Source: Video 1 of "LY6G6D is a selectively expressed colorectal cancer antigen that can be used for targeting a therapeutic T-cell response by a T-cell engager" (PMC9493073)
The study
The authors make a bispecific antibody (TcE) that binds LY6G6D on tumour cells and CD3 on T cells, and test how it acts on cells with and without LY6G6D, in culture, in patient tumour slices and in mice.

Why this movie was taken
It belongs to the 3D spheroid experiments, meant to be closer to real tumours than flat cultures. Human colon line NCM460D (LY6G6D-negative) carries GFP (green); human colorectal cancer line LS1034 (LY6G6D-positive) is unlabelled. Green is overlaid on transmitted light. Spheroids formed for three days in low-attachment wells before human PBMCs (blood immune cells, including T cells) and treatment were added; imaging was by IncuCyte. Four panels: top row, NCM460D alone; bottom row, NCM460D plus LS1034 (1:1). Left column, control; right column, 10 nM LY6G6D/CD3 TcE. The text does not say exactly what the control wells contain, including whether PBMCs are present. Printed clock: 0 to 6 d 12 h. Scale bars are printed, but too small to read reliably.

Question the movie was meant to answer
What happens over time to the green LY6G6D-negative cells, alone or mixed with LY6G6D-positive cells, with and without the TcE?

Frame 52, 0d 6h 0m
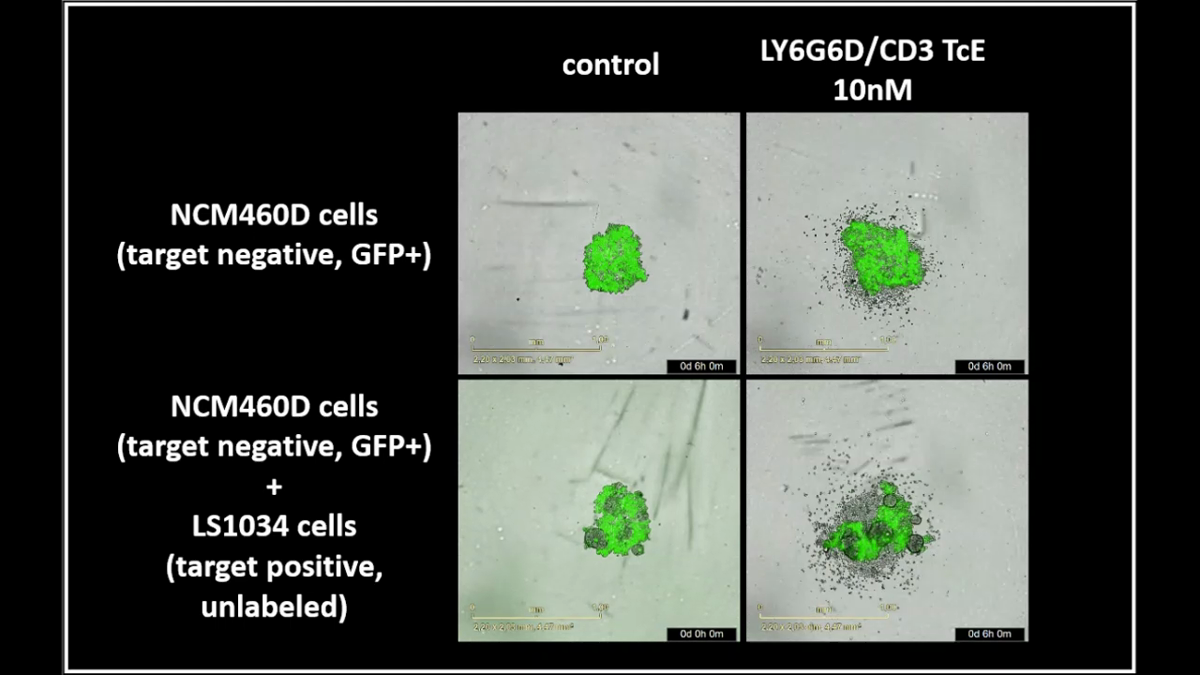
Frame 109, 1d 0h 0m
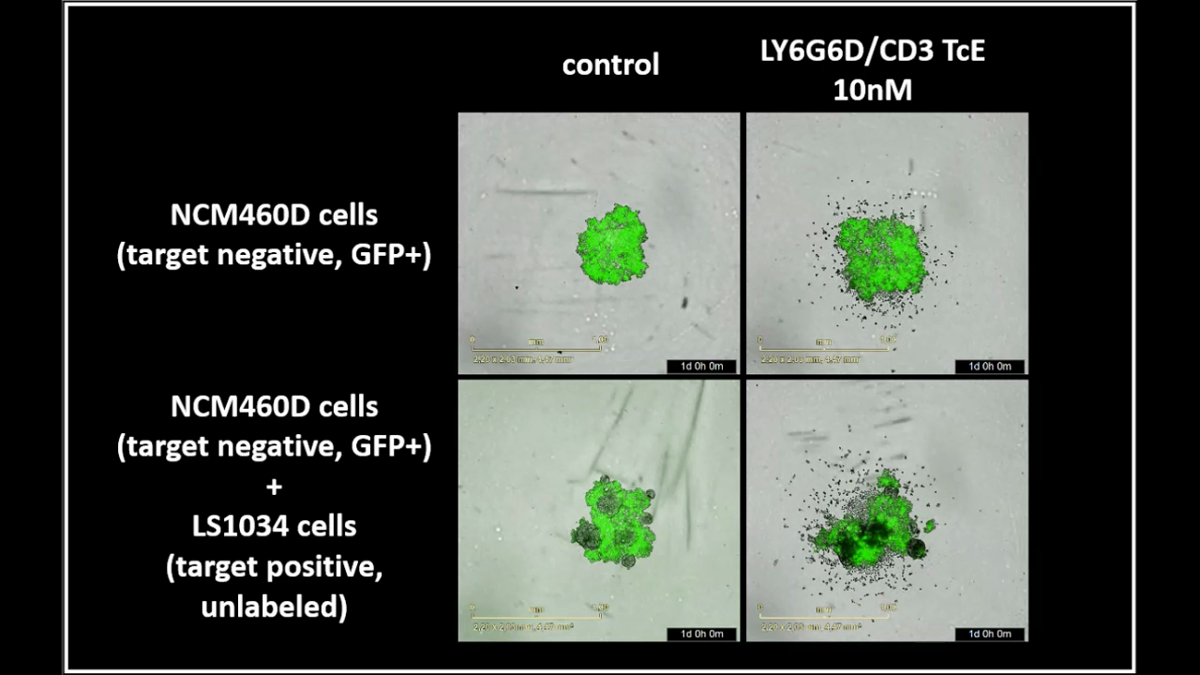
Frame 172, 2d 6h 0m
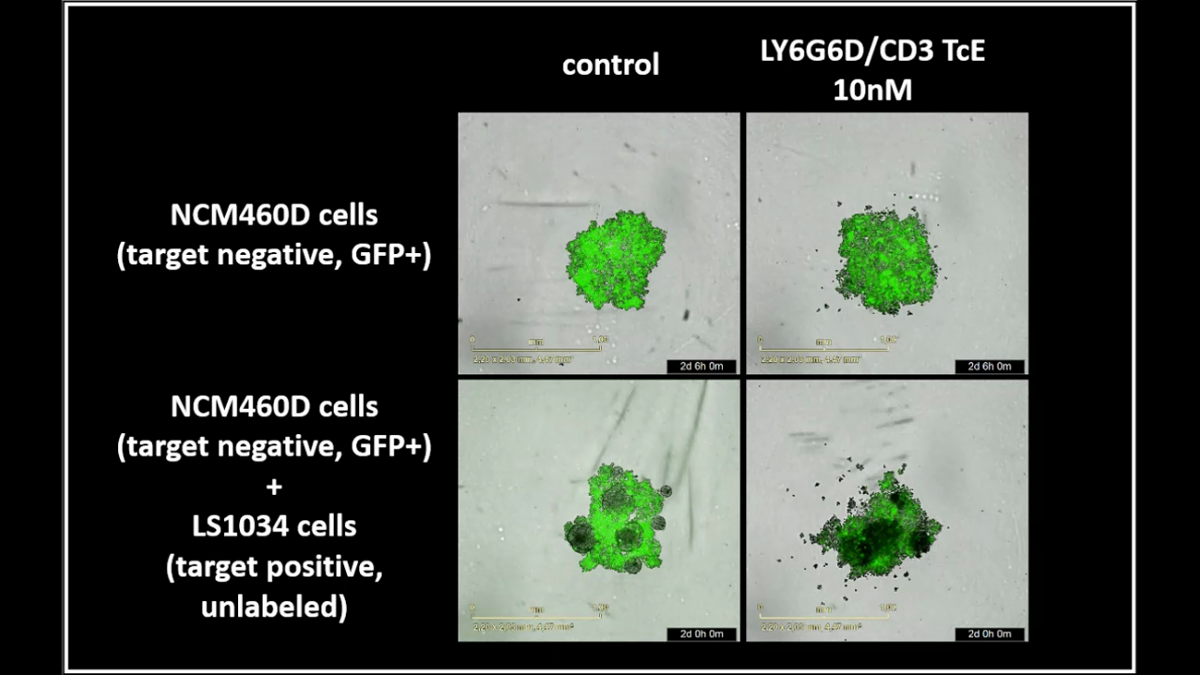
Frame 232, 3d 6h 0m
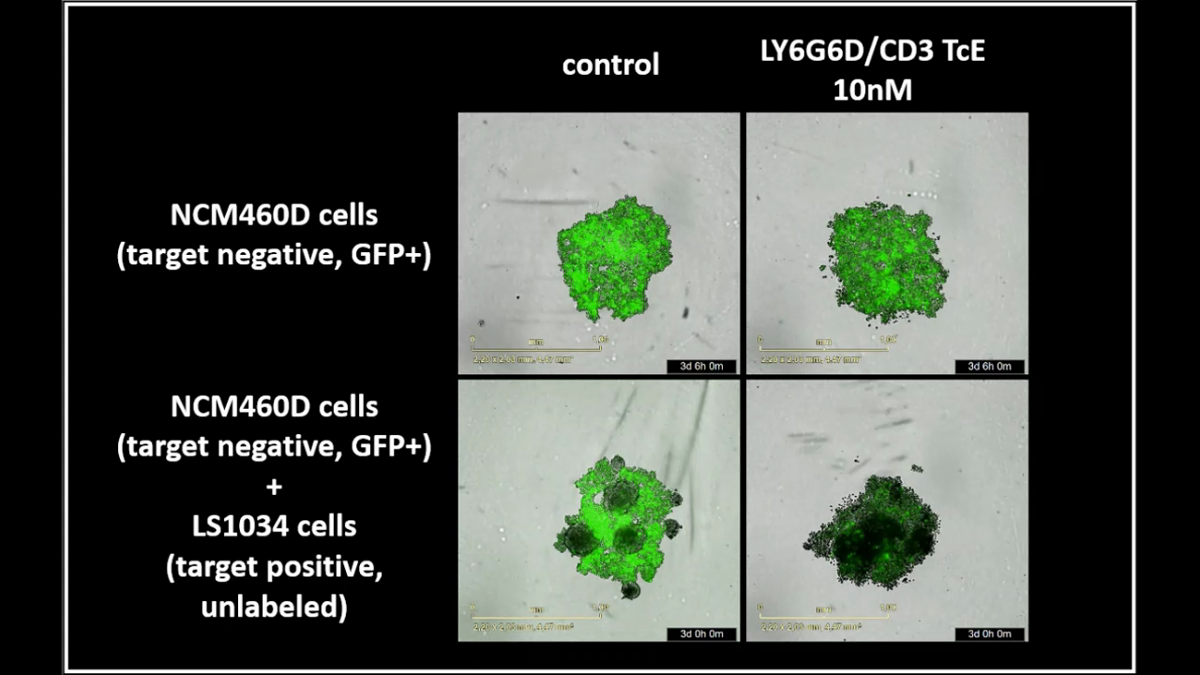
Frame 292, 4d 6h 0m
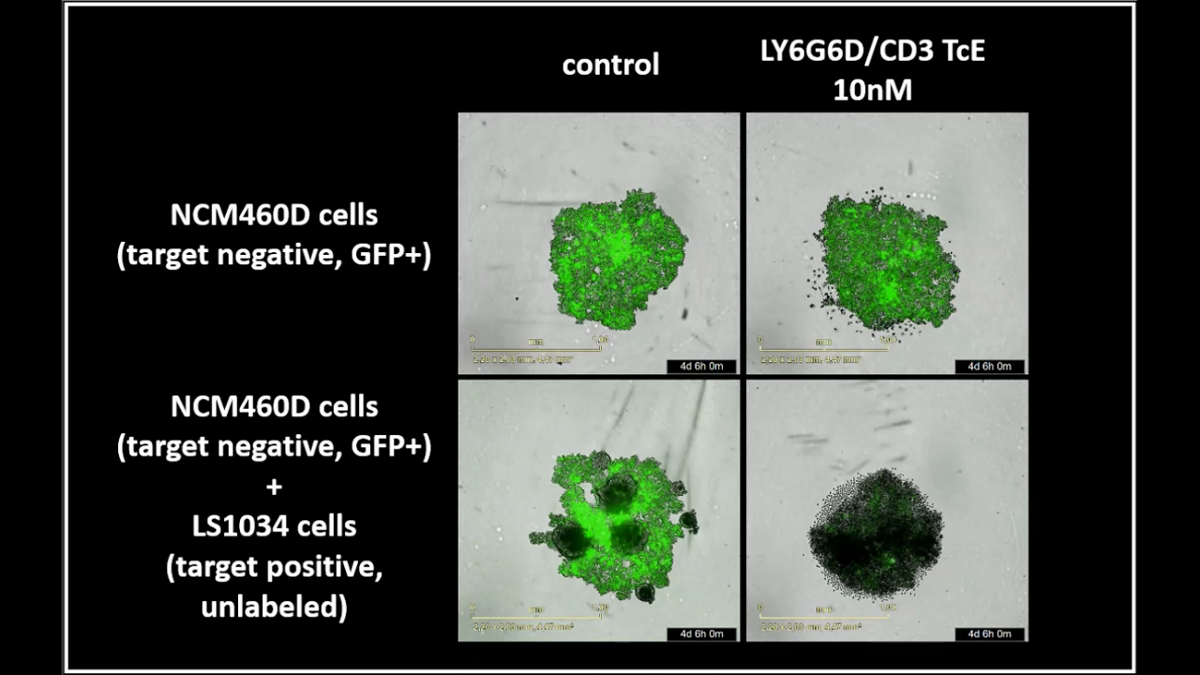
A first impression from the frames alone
Target-negative NCM460D cells fade in place, about a day after the LS1034 nests darken, and the loss reaches areas well away from the nests. Seen: NCM460D GFP still expands through the first day while LS1034 nests darken from about 12-18 h. GFP then dims from about 1 d 12 h without the GFP-positive area shrinking at first, and only about a tenth of peak remains by 4 d 6 h. Known: engager-activated T cells release cytokines that can raise ICAM-1 and Fas on neighbours. Inference: a delayed, gradual loss that reaches distant areas suggests a second step, in which NCM460D must first be sensitised or a mediator must build up, rather than simple granule spill at the nest border. The alternative is progressive masking by opaque cells.

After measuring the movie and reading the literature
Neighbour cells fade after a T-cell attack
In two of two mixed tumour balls given the T-cell drug, green cells that lack the drug's target kept growing for about a day and then lost about 90% of their glow by day four, starting roughly half a day earlier beside the large clumps of target cells; a blocked-signal well was spared, in line with what the paper concludes.

What these movies cannot show comes first: there is no death dye, and LS1034 is unlabelled in the mix, so no order of death within one spheroid can be read.

The fading is real. In 2 of 2 mixed spheroids with engager, target-negative green cells grow for a day, start to fade at about a day and a half, are at half of peak at 69 and 72 h and at a tenth at 103 and 101 h. In 5 of 5 other wells holding these cells the green rises 3.5- to 5.8-fold. It is not mainly a shadow: at equal transmitted-light darkness at 108 h, green excess is 4-10 units in the treated mixtures against 77-123 elsewhere. Opacity may add a part, since fixed-pixel green near dark nests in the blockade well drops by about a third while that spheroid as a whole grows.

Two of the first reader's supports fail. Darkening is not dying: controls darken too, later, and the blockade well darkens by 36 h with its green cells thriving. And the 'distant' lobe carries its own small nest; no green pixel is more than 180 um from a nest.

One measurement went against my own first version. Measured from the two large nests, loss starts 12 h (6-20) and 9 h (5.5-15) later beyond 60 um, in 2 of 2 spheroids, also after a rough opacity correction. At half-loss this holds in only one of two. An outward gradient fits a diffusing mediator, T cells spreading from nests, or border killing, so it does not single out the reader's mechanism.

That a mediator is needed is supported by the blockade, one well here and a dose series in the paper: little effect of FasL or TNF blockade, partial rescue by IFN-gamma blockade, full rescue by all three (Fig 6B-E). IFN-gamma and TNF appear only with LS1034, and both lines carry Fas (Supp Fig 6). The paper reports a roughly 9 h bystander lag in 2D. A caution: blockade also delays the early loss of LS1034 green (90% at 91 instead of 57 h, one well each), so it may slow T-cell attack in general.

Sensitisation through ICAM-1 and FAS was proposed in 2017 (PMC5570333), and a 3D study measured a ~12 h lag with complete killing at 200 um and none significant at 300 um (PMC11967296). What is left is a two-spheroid onset gradient of untested cause. It needs both cells labelled in one spheroid, a death dye and single blockades. The main finding is already in its source.

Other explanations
1. Masking by opaque cells: about 5% as main cause. At matched transmitted light (0.15-0.30) at 108 h, GFP excess is 9.7 and 3.9 in the two mixed TcE wells, against 77 (NCM460D + TcE), 95 and 123 (mixed controls), 86 (blockade). Against me: in the blockade well fixed-pixel GFP drops to about 0.6-0.65 of peak in and near dark nests and 0.7-0.75 farther out, so opacity or movement can give up to a third or so of the dimming, not the ~99% loss.
2. Bleaching, focus, display drift: under 3%; 5 of 5 other NCM460D wells rise.
3. Short-range granule or contact killing at nest borders: about 10% as main cause. For it: onset is 9-12 h earlier within 60 um of large nests in 2 of 2 spheroids, and all GFP is within 180 um. Against: triple blockade rescues NCM460D (1 well). A diffusing mediator or T cells crawling outward from nests would give the same gradient, so these movies do not separate them.
4. GFP down-regulation or growth arrest without death: about 10%; no death dye. 2D counts near zero at 48 h (Fig 5D) argue for death.
5. TcE or PBMC acting on NCM460D without LS1034: not supported; the one such well grows x3.5, though less than its control over 54-102 h and with a slight drop at 10 nM in Fig 6A.

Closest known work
PMC9493073 (source, opened): same effect, lag in 2D, blockade in 3D. Left over: 3D time course and distance.
PMC11967296 (2025; passages opened), nearest outside: CD3xHER2, 3D tumoroids; in one layout positive tumoroids reach 50% killing at ~20 h and negative ones ~12 h later; bystander killing complete at 200 um, not significant at 300 um; IFN-gamma and TNF. Same lag and distance dependence with better design; differs in separated, labelled islands. What is left as new is only the onset gradient inside contacting mixed spheroids.
PMC5570333 (2017; passages opened): EGFR BiTE; bystanders lysed only when near positive cells; cytokines raise ICAM-1 and FAS. It is the first reader's sensitisation model.
PMC11225608, PMC8771540: search hits only, not opened.

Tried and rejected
Nest darkening as a death clock: rejected. Automatic nest mask at 30 h: merged nests with dark NCM460D and missed the upper nest; replaced by hand-marked nests. My first claim of no near-far difference: withdrawn after checks. 'NCM460D dies before LS1034': not claimed. LS1034 starts display-saturated; pixels starting at 100-180 units reach 80% at 47 h and 50% at 97 h, against 37 and 47 h for NCM460D of equal brightness, but the same fixed-pixel test gives an 80% crossing at 41 h in the untreated LS1034 control because the ball moves, so it fails its own control.

